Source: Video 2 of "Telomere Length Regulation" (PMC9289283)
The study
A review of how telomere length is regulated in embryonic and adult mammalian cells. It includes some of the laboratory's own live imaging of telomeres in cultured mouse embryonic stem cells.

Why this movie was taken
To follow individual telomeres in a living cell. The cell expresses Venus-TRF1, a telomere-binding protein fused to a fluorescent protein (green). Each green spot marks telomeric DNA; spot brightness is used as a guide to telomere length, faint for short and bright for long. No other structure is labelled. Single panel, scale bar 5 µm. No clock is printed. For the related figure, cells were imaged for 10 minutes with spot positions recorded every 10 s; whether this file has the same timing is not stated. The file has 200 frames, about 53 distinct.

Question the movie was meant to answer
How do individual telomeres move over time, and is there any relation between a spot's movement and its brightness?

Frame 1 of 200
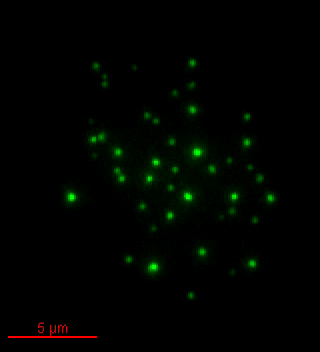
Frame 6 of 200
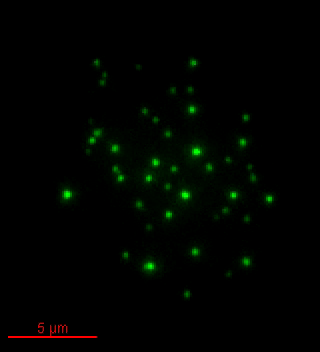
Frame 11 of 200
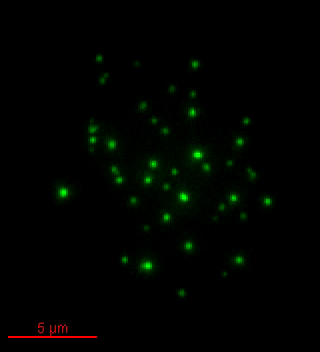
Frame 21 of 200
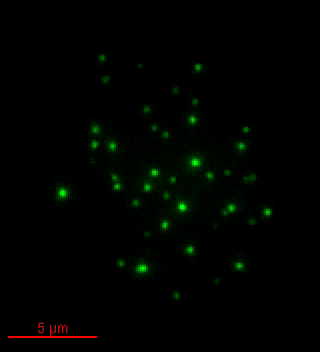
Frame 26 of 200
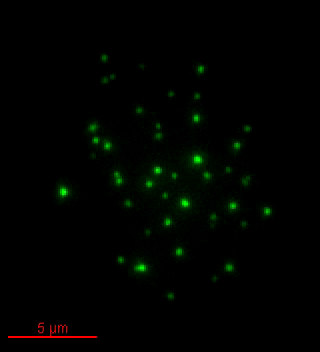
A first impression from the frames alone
The brightest telomeres all ride in one stream, so brightness may be partly confounded with depth. Seen: after allowing by eye for a net clockwise turn of about 8° between frames 1 and 200, all four brightest foci and most of the next brightest shift little relative to one another. The separation of the two brightest central foci stays near 2.6 µm. The foci carried about 1.1–1.6 µm down and right relative to them are dim or only moderately bright. Dim foci occur in both streams, but I find no very bright focus in the second. Inference: if the streams are depth layers, one layer either holds the longest telomeres or is imaged more brightly through focus, scattering or aberration. Either would affect the use of brightness as length. It could also bias the mobility-brightness relation if any depth-dependent motion remains after correction. The sample is one nucleus with few very bright foci, so chance is possible.

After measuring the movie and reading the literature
Brightest telomeres lie toward one side of nucleus
In one slowly turning nucleus the 8 brightest of 44 telomere spots lie in one half of the inferred depth range, and spots on the opposite face look slightly blurred for their brightness, so imaging depth may contribute to brightness; a second movie did not show this.

The decisive tests cannot be run here: raw z-stacks, a measured point-spread function, telomere FISH and more nuclei. The one other movie that could repeat the pattern did not (0 of 1). What follows describes a single nucleus.

Telomeres in this mouse embryonic stem cell nucleus move in two streams. The first reader noticed that the brightest keep together and asked whether brightness, the stand-in for telomere length, is mixed up with depth.

The streams are there. The file holds 40 independent images and I followed 44 foci. With in-plane shift and turning removed, the remaining displacement runs along one diagonal wherever a focus sits. One hidden coordinate explains 69% of that motion and shrinks toward the rim, as expected if the near and far faces of a flattened nucleus tip slightly. I infer depth; it was not measured.

The brightness claim holds in part. The 8 brightest of 44 foci are all in one half of the coordinate, against 26 of 44 overall, but only 6 of those 8 lie clearly on the bright face. The far-left and lower foci are rim foci, and the opposite face holds ranks 9, 13, 14 and 15. The overall correlation is modest (rho 0.30, p 0.046), depends on where the line is drawn, and is not significant after allowing for distance from the centre (p 0.10).

Spot width is the stronger clue. At equal brightness, foci toward the dim face are wider (partial rho -0.67; none of 10,000 shuffles as strong), even without the brightest or widest foci and after allowing for their own motion. The difference is only a few nanometres, almost nil in y medians. Longer telomeres on one face alone would not do this; less compact or paired telomeres might. Aberration with depth is known to blur and dim together (PMC4379090), so I put an optical contribution at about even odds.

The paper's conclusion is not overturned. Taking out layer motion reveals the reported relation: dimmer foci move more (rho -0.47, p 0.001), also with depth controlled (-0.38, p 0.011), within the bright face (-0.71, p 0.0015) and, not significantly, within the dim face (-0.45, p 0.08). In a smaller late-chosen subset these become -0.57 and -0.25. Assumed brightness corrections weaken it to between -0.38 and -0.27.

Movie 3 has bright blobs in both depth bands and no brightness trend, though the render is a weak test. The passages, figure and supplement examined do not mention the issue. This is a modest caution: a probably known optical effect, possibly at work in one nucleus.

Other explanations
1. Chance for the brightness split, 0.25. For: few bright foci, post hoc split, several tests not significant, Movie 3 negative. Against: it does not explain width at matched brightness.
2. Biology: one face holds longer telomeres, or less compact or paired ones, 0.15. For: cannot be excluded without FISH. Against: length alone would put both faces on one width-brightness curve, and they are not.
3. Motion during the z-stack blurring the more mobile second face, 0.1. For: second-face foci move more after correction (98 v 63 nm per step). Against: width v depth remains -0.58 after controlling for motion. Part of that extra motion may itself be poorer localisation.
4. Saturation, bleaching or repeated frames, below 0.05. Saturated pixels occur only early; late rho is 0.29; fading v z is rho -0.01.
5. In-plane sliding of chromatin rather than depth (alternative to the layer reading), 0.1. Against: streams interleave in x-y. No absolute depth was measured.

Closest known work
Nearest on the optics, PMC4379090 (opened, passages read): refractive-index mismatch broadens the point-spread function and lowers peak intensity with depth. Same: wider and dimmer together. Differs: confocal, beads and fixed brain, not telomeres in one live nucleus.
Nearest on the biology, PMC2585561 (opened, passages read): dimmer GFP-TRF1 telomeres move more in human cancer nuclei. Same: intensity-motion relation. Differs: 3D stacks every second, drift subtracted, rotation reported negligible; no brightness-depth test in the passages read.
PMC6893014 (opened): guide to 3D telomere imaging, covers projection overlap, z elongation and flat-field; no brightness-depth correction in the passages read.
PMC10970233 (opened): 3D STED of telomere width and intensity; no depth test in the passages read.
PMC10659418 (abstract only): aberrations reduce signal in thick samples.
Left as new: only the application to telomere brightness and mobility in this one nucleus.

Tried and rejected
Raw and rigid-only motion: brightness v step weak (rho -0.19, -0.25, not significant), so uncorrected layer motion may mask the relation. Net displacement after correction v brightness: -0.26, p 0.10. Depth-dependent fading: none (-0.01). Position-dependent stretch as the cause of the streams: none (R2 0.002). Movie 3 brightness and width tests: no brightness trend, weak width trend. Matching Movie 3 to this nucleus: inconclusive (best 7.1 v scrambled maximum 6.3, no consistent pose). First tracking lost lower-right foci at an early jump and was replaced. Some dim or possibly swapped tracks (24, 43) were dropped in sensitivity tests; the exclusion was decided after seeing results.

